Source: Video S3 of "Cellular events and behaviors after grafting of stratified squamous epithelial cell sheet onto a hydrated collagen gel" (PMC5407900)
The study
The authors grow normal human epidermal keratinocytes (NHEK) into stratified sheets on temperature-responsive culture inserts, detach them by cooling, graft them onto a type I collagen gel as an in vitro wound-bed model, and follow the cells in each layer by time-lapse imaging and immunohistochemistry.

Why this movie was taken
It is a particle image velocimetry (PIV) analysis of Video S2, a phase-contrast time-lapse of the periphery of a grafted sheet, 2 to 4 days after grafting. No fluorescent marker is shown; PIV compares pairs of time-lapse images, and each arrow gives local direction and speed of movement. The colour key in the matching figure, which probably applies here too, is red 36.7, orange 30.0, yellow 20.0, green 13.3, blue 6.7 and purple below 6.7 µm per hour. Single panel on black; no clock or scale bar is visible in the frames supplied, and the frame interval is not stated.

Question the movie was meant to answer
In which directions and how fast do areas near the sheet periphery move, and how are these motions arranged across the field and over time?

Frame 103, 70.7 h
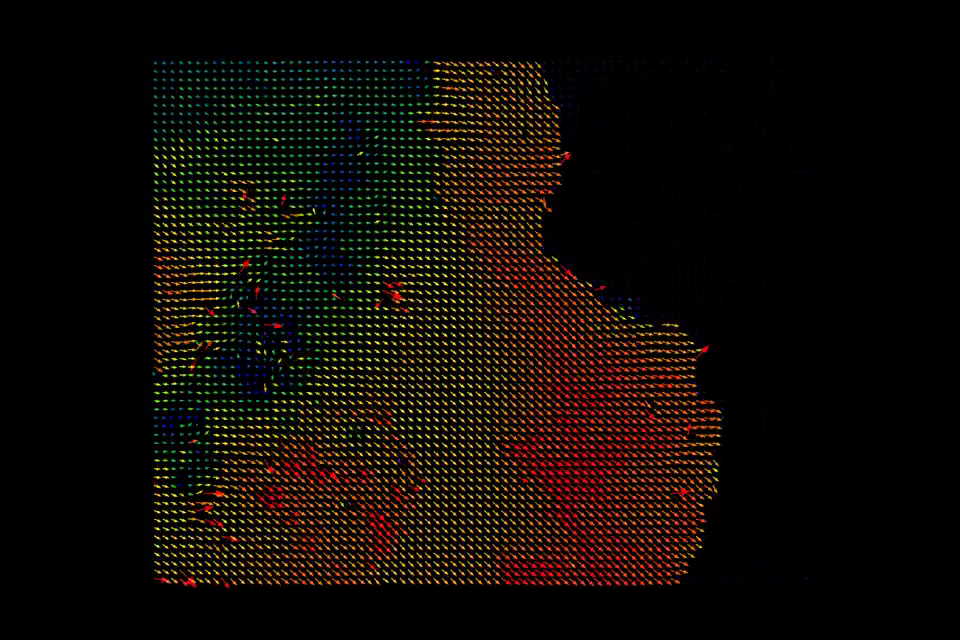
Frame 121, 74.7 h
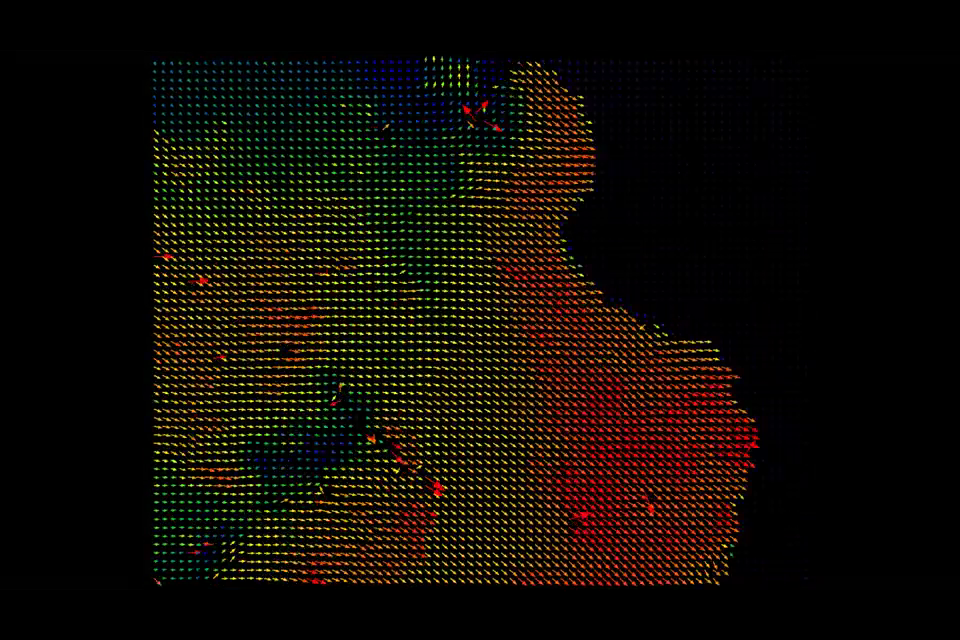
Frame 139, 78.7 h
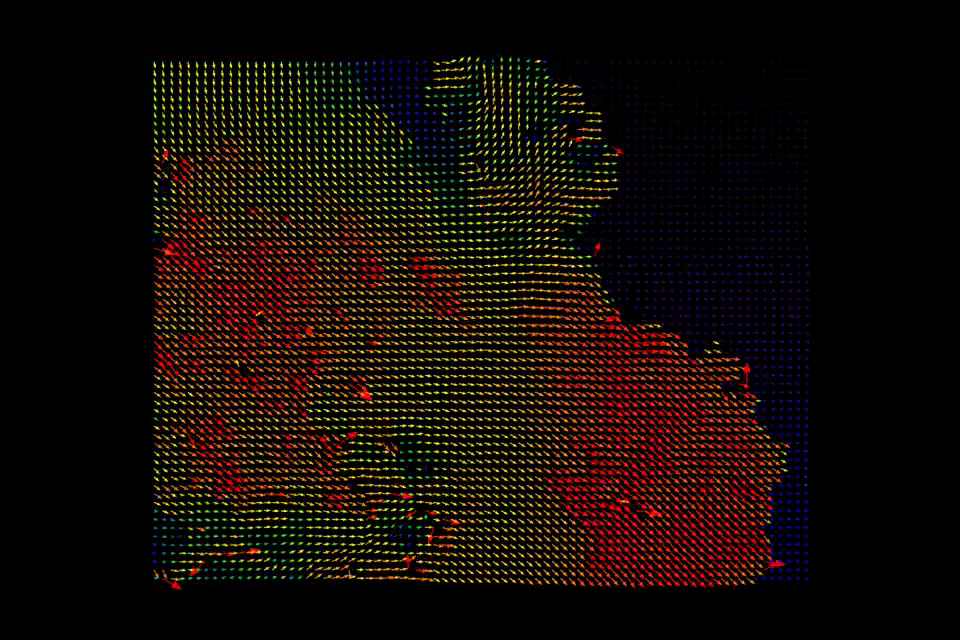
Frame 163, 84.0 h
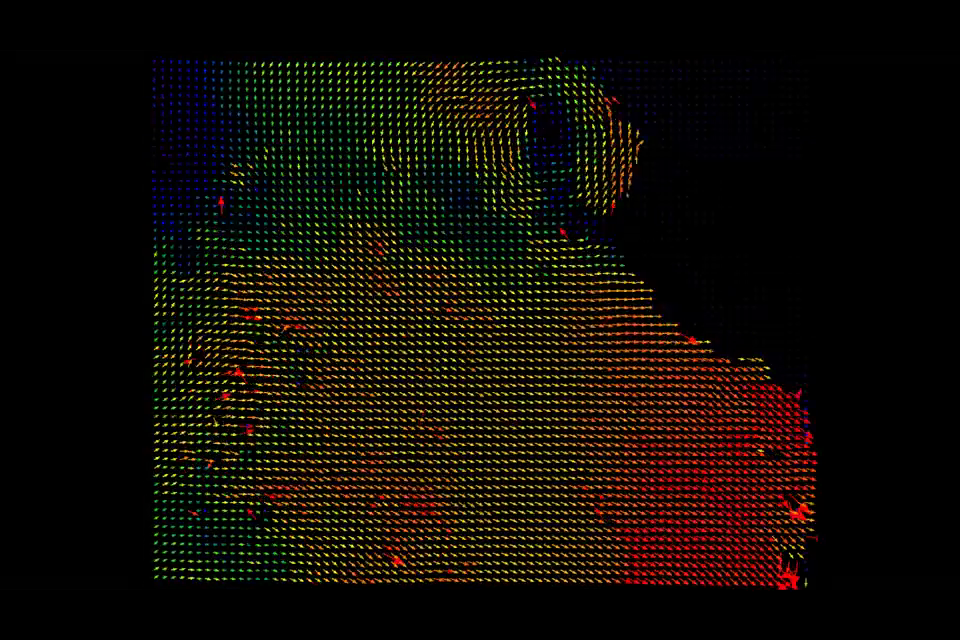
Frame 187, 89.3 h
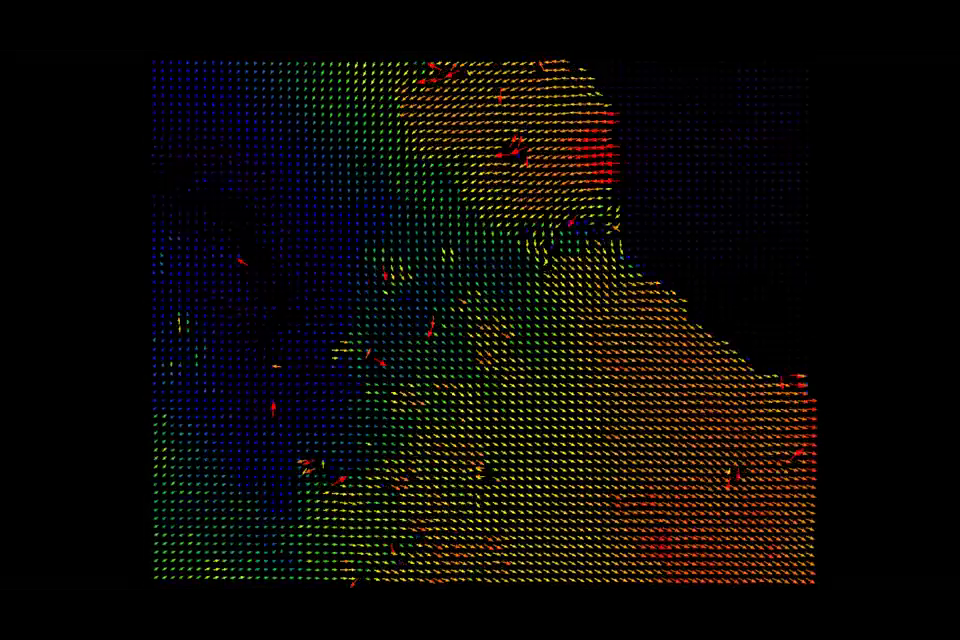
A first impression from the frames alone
A closed vortex forms at the free margin, its core exits through the edge, and the lobe switches from advance to retreat. Seen: flow beside the upper margin curls by 78.7 h and circulates round a nearly still core by 84 h. The core reaches the edge by about 87 h, leaving inward-moving cells, and the whole lobe streams inward by 89 h. Established: swirls are common in confined or dense monolayers where coupling outweighs a shared cue. Inference: here a swirl at an open edge may be the intermediate by which edge tissue reverses polarity, with loss of the core through the margin converting rotation into retreat. The sequence is clear in this one lobe, but the cause is not.

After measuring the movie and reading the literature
A moving swirl accompanies a skin-sheet lobe's retreat
In one lobe of one grafted skin-cell sheet, the turn from advance to retreat swept along the lobe together with a travelling swirl centre, with cells on the margin side of its path turning one way and cells on the inner side the other; whether the swirl causes the retreat or only marks it is untested.

The movie shows arrows computed from a film of a keratinocyte sheet spreading over collagen. I measured the motion again from that film (Video S2). It holds 74 real time points, and the bare gel hardly moves. The swirl is therefore not drift or the authors' software. Everything below is one lobe and one event.

The upper lobe advances until about 80 h. From 74 h a band of cells moving up along the margin appears behind the edge and reaches the rim near 83 h. A counterclockwise vortex then closes: its centre is found in eight of eight intervals from 82.2 to 86.9 h and is ringed on all sides from 82.9 to 86.2 h. The lobe turns inward over the same hours, and its margin later falls back about 80 pixels, roughly 210 µm.

The vortex and the turn travel together. In eight of eight row bands, tissue behind the edge turns inward 0.3-0.7 h after the core reaches that row, about one frame interval; all 32 tracers on the margin side of its path turn counterclockwise and all 33 on the inner side turn clockwise. The tracers share one smoothed flow field, and a core must lie where velocity is zero, so some of this agreement is built in. The core moves at about 35 pixels per hour, tissue around it at 3 to 5.5, so it is a moving pattern through which cells pass without orbiting.

Two parts of the first reader's account fail or are unproved. The core first appears at the top limit of the field, so formation at this margin is not shown. Between 82% and 96% of the lobe was already moving inward before the core was lost, so its exit does not convert rotation into retreat. Whether the vortex drives the turn, marks it, or both follow a pull from shrinking upper tissue is untested; order cannot be resolved at this frame rate.

None of four other movies shows a rotating core, but none contains a comparable retreat: two have none, and two show early shrinkage. The link cannot be replicated here.

The paper says cells move forward and sometimes backward, and Fig. 4B prints the vortex frame without comment on rotation in the passages read; Fig. 7 and Fig. S3 add nothing on it. In HaCaT monolayers, paired defects accompany reversal of migration. What is left as new is a core, apparently single, crossing a free-edged lobe. Defects of opposite sign at the rim after 87 h leave a partner possible.

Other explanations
(a) Loss of the core through the edge triggers retreat: counted against, since 82-96% of vectors reversed beforehand; n = 1. About 0.1.
(b) Vortex drives the turning as it passes: order at matched rows permits it; untested. About 0.2.
(c) Pull or recoil from outside the field or the contracting fold as the trigger: for, tissue behind the fold slows and turns weakly inward (u 2.8 to -1.1 px per interval), brown tissue gathers at top left, the core enters from the top, and authors describe upper-layer shrinkage through days 2-4 (Fig. 7). Against, inward speed is highest at the rim at 88-89.5 h (5.2-6.3 against 4.2-4.8 px at 200-240 px). Not excluded. About 0.3.
(d) Margin detachment or curling: a smooth refractile lip spreads up from the notch, frames 155-200; not testable without depth.
(e) PIV, drift or display artefact: rejected by independent PIV, still gel and the drift test. Below 0.03.

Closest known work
Nearest: PMC11023523 (opened by keyword passages), HaCaT keratinocyte monolayers. Same: reversal of collective motion coincides with transient +1/-1 defects, whose re-pairing and annihilation flip polarity. Differs: many paired defects in confined monolayers (also scratch wounds, where motion orients toward the wound). Left as new: one +1 core crossing a lobe at a free margin as it turns to retreat, in a stratified graft.
PMC7498264 (opened by passages): vortices in freely expanding MDCK sheets; interior, tissue-spanning, edge advances steadily.
Not opened, abstracts only: PMC6131553, long-range coordinated keratinocyte migration; PMC7075903, swirl-like correlations; PMC5990758, velocity waves travelling backwards.

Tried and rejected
Withdrawn after rechecking: "by-product" (front does not precede the core at matched rows); rim delay "0.6-2.6 h" (correct: 0.7-3.3 h); "about half of tracers turn +220" (correct split: 32 counterclockwise, 40 clockwise, 1 neither). Tracer winding about the moving core is mixed (-125 to +207 degrees, 5th-95th percentile) and about a fixed point only 13-29 degrees, so closed orbits by cells are rejected. Otsu texture mask failed after 81 h, replaced. The PIV peak score is not properly normalised (median 1.36) and was not used. Isolated +1/-1 points near the rim at 77-78 h and after 87 h lie where gel vectors mix in; they are reported as weak points, not counted as the core. The scan in other movies uses a coarser grid (16 px; 20 px for S2) and could miss small swirls.

